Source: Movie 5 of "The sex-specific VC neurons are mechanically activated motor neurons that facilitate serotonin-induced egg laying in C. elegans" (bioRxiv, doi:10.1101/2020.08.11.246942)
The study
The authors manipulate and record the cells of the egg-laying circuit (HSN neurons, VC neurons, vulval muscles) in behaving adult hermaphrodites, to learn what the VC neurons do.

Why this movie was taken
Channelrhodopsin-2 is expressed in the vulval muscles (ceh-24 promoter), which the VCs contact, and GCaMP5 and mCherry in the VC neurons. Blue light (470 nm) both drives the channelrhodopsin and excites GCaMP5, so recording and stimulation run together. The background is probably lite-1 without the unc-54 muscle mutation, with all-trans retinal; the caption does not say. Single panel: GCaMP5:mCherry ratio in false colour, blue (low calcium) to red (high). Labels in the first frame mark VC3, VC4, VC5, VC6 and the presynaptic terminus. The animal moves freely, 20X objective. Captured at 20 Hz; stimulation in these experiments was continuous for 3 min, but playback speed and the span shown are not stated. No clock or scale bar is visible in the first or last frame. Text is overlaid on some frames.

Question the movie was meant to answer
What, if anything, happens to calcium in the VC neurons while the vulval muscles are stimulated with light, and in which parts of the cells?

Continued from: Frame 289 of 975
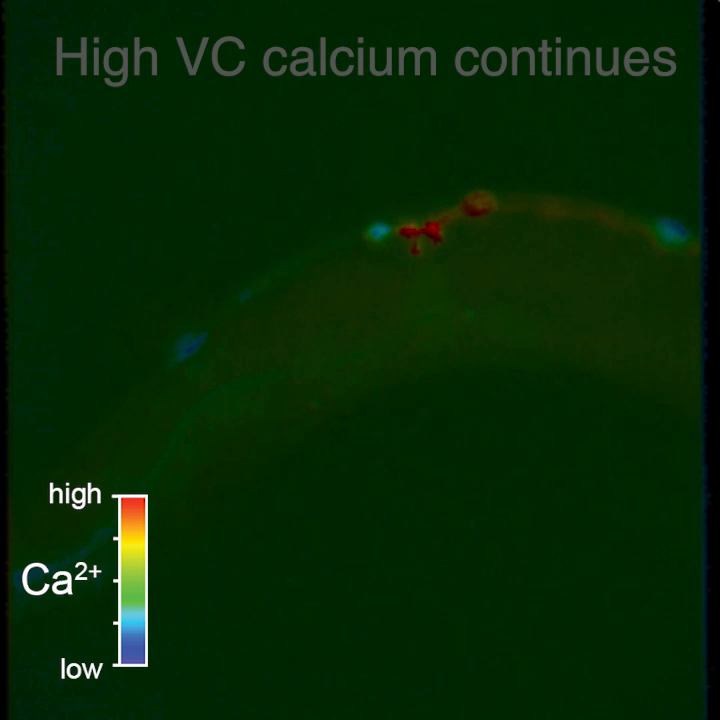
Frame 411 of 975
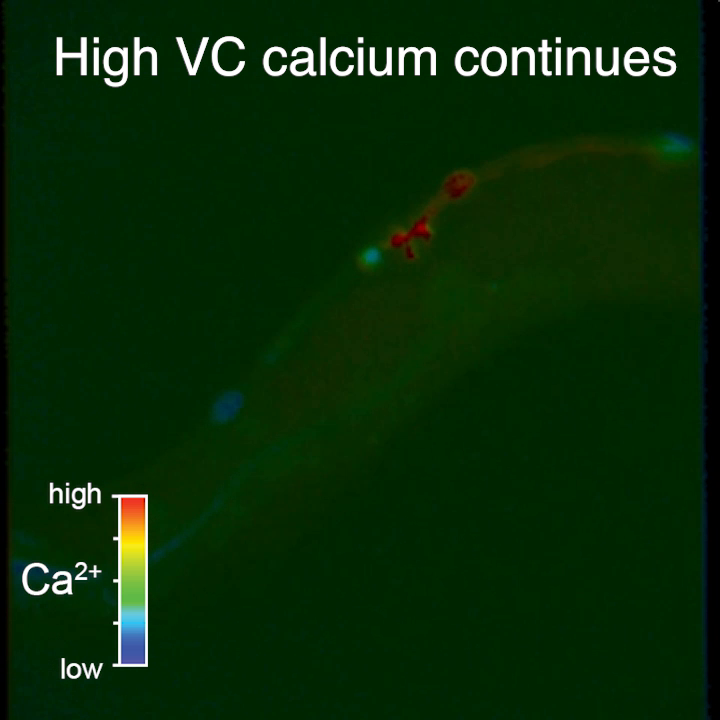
The response at the vulva holds through nearly a full body bend: the terminus stays saturated and the probable VC4 soma near the top of the GCaMP5:mCherry scale while the ventral side curls inward and straightens again. VC4 and VC5 draw about a fifth closer, then separate again, so if stretch feeds the signal it is probably local pull by the light-driven muscles rather than tension along the cord; saturation could hide modest modulation.

The cord shortens from VC3 to VC4 before VC5 to VC6, a wave running toward VC6 that fits forward crawling, so high VC activity does not visibly stop locomotion here. The endings bunch and then spread with this bend, so the earlier reading of their fork as maintained muscle pull was too confident.

VC3 drifts to a slightly higher ratio, then its core partly falls back, perhaps through mixing with the raised process beside it. VC6 and the probable VC2 stay low, and VC5 remains far below VC4.

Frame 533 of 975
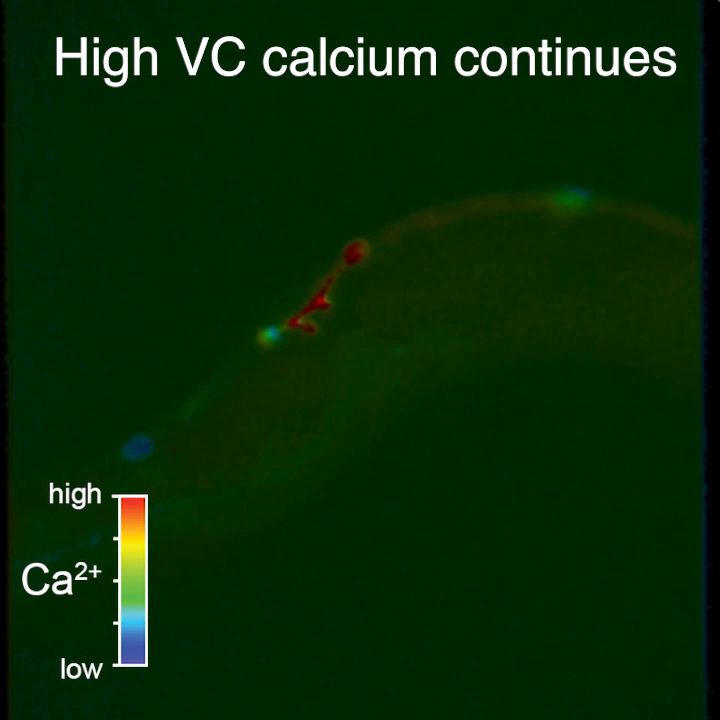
High VC calcium near the vulva persists through another complete body bend: the presynaptic terminus stays saturated and the probable VC4 soma remains near the top of the ratio, with no further egg laying marked and no egg emerging. This supports the earlier view that VC activity alone does not time each egg's release; egg position or muscle coordination probably matters too.

The axon joining the terminus to VC4 again reads at the top of the GCaMP5:mCherry scale where it is sharply focused, as a beaded strand while the cord is shortened, and looks paler when it blurs. It had already reached this level in earlier bends, so this is not a new spread of activity; the axon has probably stayed high throughout, with focus and mixing with surrounding signal setting how warm it appears.

VC3 shifts from low towards mid-scale, but its mixed ratio and the raised process beside it leave true recruitment uncertain. VC5 stays far below VC4, and VC6 low. The shortening again travels from VC3–VC4 to VC5–VC6, consistent with continued forward crawling.

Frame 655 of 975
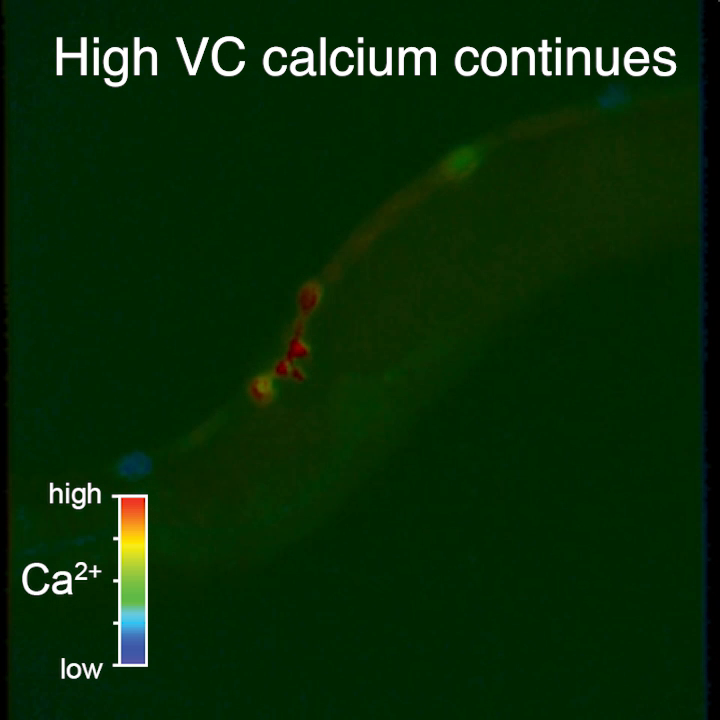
VC5 now joins the response: its soma jumps from a low ratio to near the top of the GCaMP5:mCherry scale within about a dozen movie frames (541–553), then partly falls, leaving a mid-scale core and warmer rim. The whole soma rises while sharply focused, so spillover from the endings is unlikely. The bias toward VC4 was therefore a difference in recruitment, not an inability of VC5 to respond.

VC4 climbed gradually, but VC5 switches on abruptly, as if sustained terminal depolarisation finally crossed a threshold for opening somatic calcium channels. The jump comes as the cord lengthens on both sides of VC5, and VC4 and VC5 are then farther apart than in any earlier bend, by somewhat under a tenth. Much of the later decline accompanies shortening. Stretch may therefore have helped, but nearly the same lengthening came earlier, as the first eggs emerged, without such a jump, so it is probably not sufficient.

The terminus stays saturated as the endings bunch and respread with the bend. VC4 dips slightly and recovers, VC3 holds mid-scale and VC6 stays low. No egg emerges or is marked, so recruiting both vulval VCs does not by itself ensure release.

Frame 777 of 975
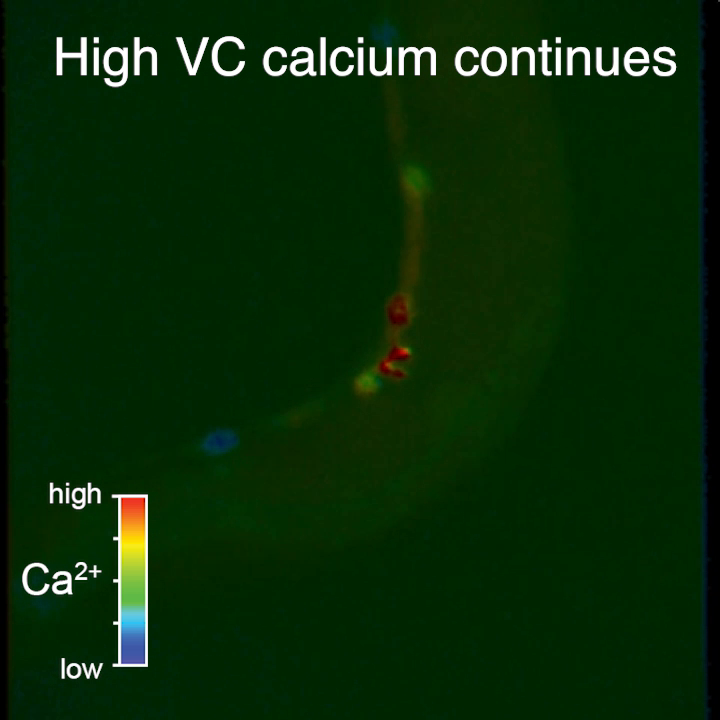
The VC response stays high at the vulva, but VC5's burst subsides: its soma falls gradually from a warm-rimmed mid-scale to a more even mid-scale GCaMP5:mCherry ratio, still well above its original low. Calcium clearance or partial closing of somatic channels, with some maintained drive, would explain a fast rise followed by this slow, incomplete decline.

VC5 keeps falling while the cord between VC5 and VC6 lengthens by almost half, and does not rebound. That weakens the earlier suggestion that lengthening of this segment helped trigger its rise; local pull at the muscle contacts remains possible.

The terminus remains at the top of the scale as the ventral side curls inward and VC4 and VC5 draw closer. Late cooler tips on the endings could be a slight local fall or channel misalignment as they move. The probable VC4 soma looks paler when blurred, then high again when sharp, so no real dip is established. VC3 holds mid-scale and VC6 stays low, with no new egg laying marked.

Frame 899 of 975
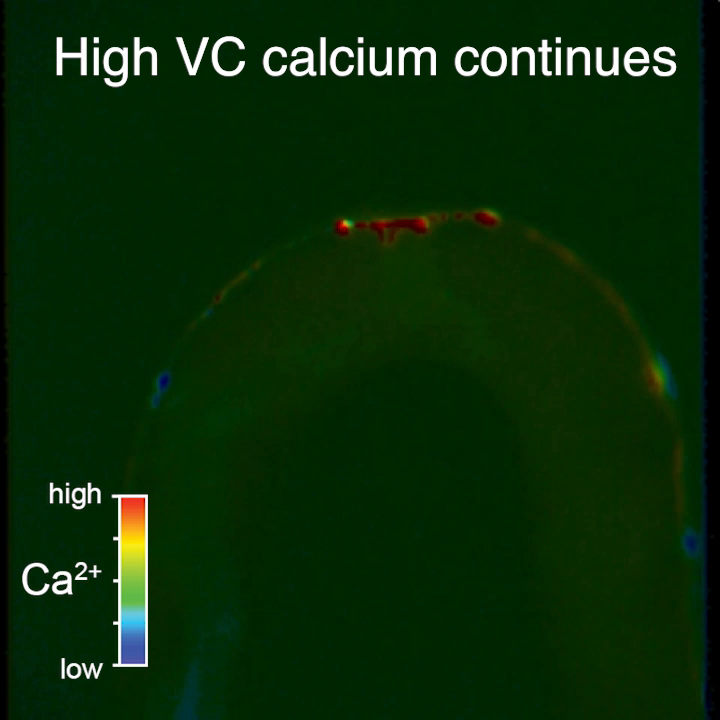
Calcium activity around the vulva persists, while VC5 first loses more of its burst and then may be recruited a second time. Its soma cools from a warm mid-scale to a mid-to-low ratio by about frame 830, breaks into high and low halves as the body swings round, then from about 885 reads mostly at the top of the GCaMP5:mCherry scale with a small low edge facing the endings. VC3 and, briefly, VC4 show a similar split, so misaligned channels during movement could create part of this, and the rise is less secure than VC5's earlier whole-soma jump.

The body bend carries the vulva from the inner to the outer side of the curve, and VC4 and VC5 end up nearly twice as far apart, the widest yet. The endings stretch into a bar with short branches into the body, saturated throughout, joined to both somas by high-ratio strands. VC5 was still falling during the first part of this lengthening and turns high only near the widest point, so local stretch stays plausible but with a threshold, though ongoing muscle depolarisation could suffice. The fibre toward VC6 shows warmer beads, perhaps spread from VC5, yet VC6's soma stays low despite its segment lengthening, so general cord stretch remains insufficient. No further egg laying is marked.

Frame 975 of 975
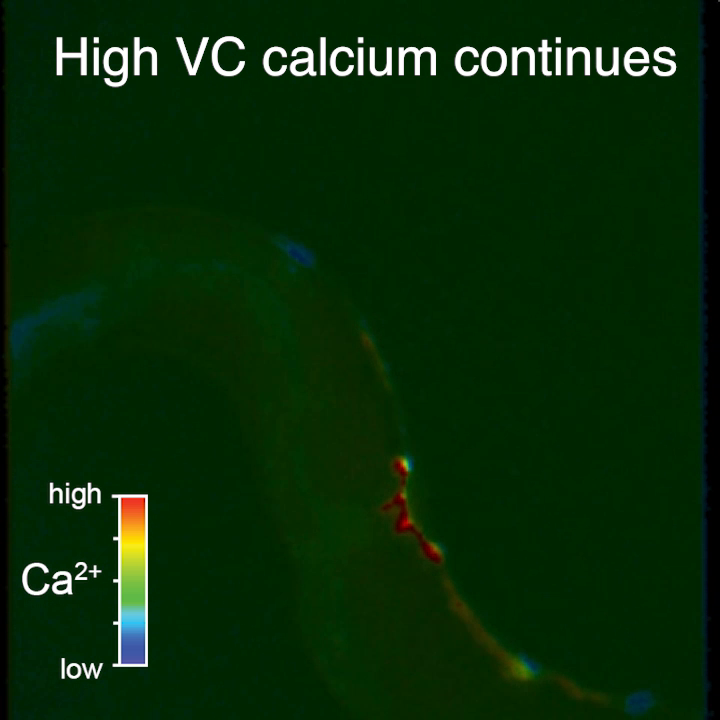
VC5's second activation is partly supported now: for most of this stretch the bulk of its soma stays near the top of the GCaMP5:mCherry scale, like VC4 and the terminus. The low edge keeps facing one way as the body turns, which fits channel misalignment, while VC6 and the probable VC2 stay low without a matching high side. In the last frames that low side widens to nearly half the soma, so a partial fall in VC5 cannot be excluded. VC3 remains mixed.

The cord shortens from VC3–VC4 first, then by more than a third between VC4 and VC5, where the endings fold from a bar into a zigzag, as forward crawling continues. Most of VC5 stays high through much of this shortening, so a lengthened cord is not needed to hold it up, though the late change leaves a weaker contribution open; local muscle pull, coupling or a relay remain possible. The raised stretch toward VC6 is separated from VC5 by a low segment, so my suggestion that it spread from VC5 is weaker.

The movie ends with the terminus and VC4 still high and no further egg laying marked. Light-driven muscles therefore appear to maintain vulval VC activity, but sustained activity does not ensure release. Without a light-off period, persistence and mechanism remain unresolved.

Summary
The VC motor neurons contact the vulval muscles and, from other work, release acetylcholine onto them and share gap junctions with the vm2 muscles (PMC5142809). Here channelrhodopsin drives the muscles and VC GCaMP5 reports what returns. Real times are unavailable, so I use frame numbers.

After a held opening image, which is the first lit moment slightly enlarged, and a dim frame (77), the VCs start at low calcium (79). The presynaptic terminus warms by 83–85 and fills to the top of the scale by 95. Probably two eggs then emerge (101–107) and a third near 255, each visible as a faint body outside the vulva. The axon toward VC4 follows the terminus, and the VC4 soma climbs from mid-scale (135) to the top by about 200. The terminus stays high to the end, apart from slight, uncertain cooling at its tips near 777. VC5 stays mostly low, jumps at 541–553, subsides until about 830 and probably rises again (from about 885), perhaps partly falling at the end. VC6 and the probable VC2 somas stay low, while VC3 drifts to a mixed mid-scale ratio. Forward crawling continues with regular bends. Excitation of the muscles thus seems to feed back onto the neurons innervating them, where acetylcholine release could reinforce contraction.

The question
VC calcium rises during vulval muscle stimulation. It appears first at the presynaptic terminus (83–95), then in the axon and VC4 soma (97–200), and later and intermittently in VC5. VC6 never clearly responds and VC3 is uncertain. The rise persists to frame 975 without further eggs.

The movie answers what happens, and where, fairly clearly for one animal. It only partly shows that muscle stimulation is the cause: the baseline is short, there is no light-off period and no no-retinal control. In the authors' recording of spontaneous egg laying, VC calcium falls back to low levels between events, so the unbroken response here is unlike natural activity. Stretch, electrical coupling and a relay are not separated. Saturation hides terminal dynamics.

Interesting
1. The VC4 soma climbs gradually, whereas VC5 jumps, subsides and probably rises again. Their somas may differ in channels or in distance from the entry site. The first VC5 jump is fairly secure; the second is less so, because channel misalignment could contribute. Recording many animals with simultaneous two-channel imaging and a less saturating sensor would show whether the asymmetry is consistent.

2. Eggs emerge only twice, about one body bend apart and at a similar point in the bend, as the ventral side at the vulva lengthens, although VC calcium stays high throughout. Bend posture may gate release, but later bends pass the same phase without an egg, so egg position or muscle coordination must matter too. Confidence is moderate with only two events. Imaging eggs in the uterus during longer stimulation would test this.

3. The terminus rises before the vulval cord lengthens, and later bends repeatedly stretch it with little visible change, so general stretch is probably not the trigger. Yet both VC5 rises come when VC4 and VC5 are farther apart than before, so local pull remains possible. Confidence is moderate, limited by saturation. Tests include blocking muscle contraction while keeping depolarisation, pulling the vulva mechanically, and removing gap junctions or HSN.

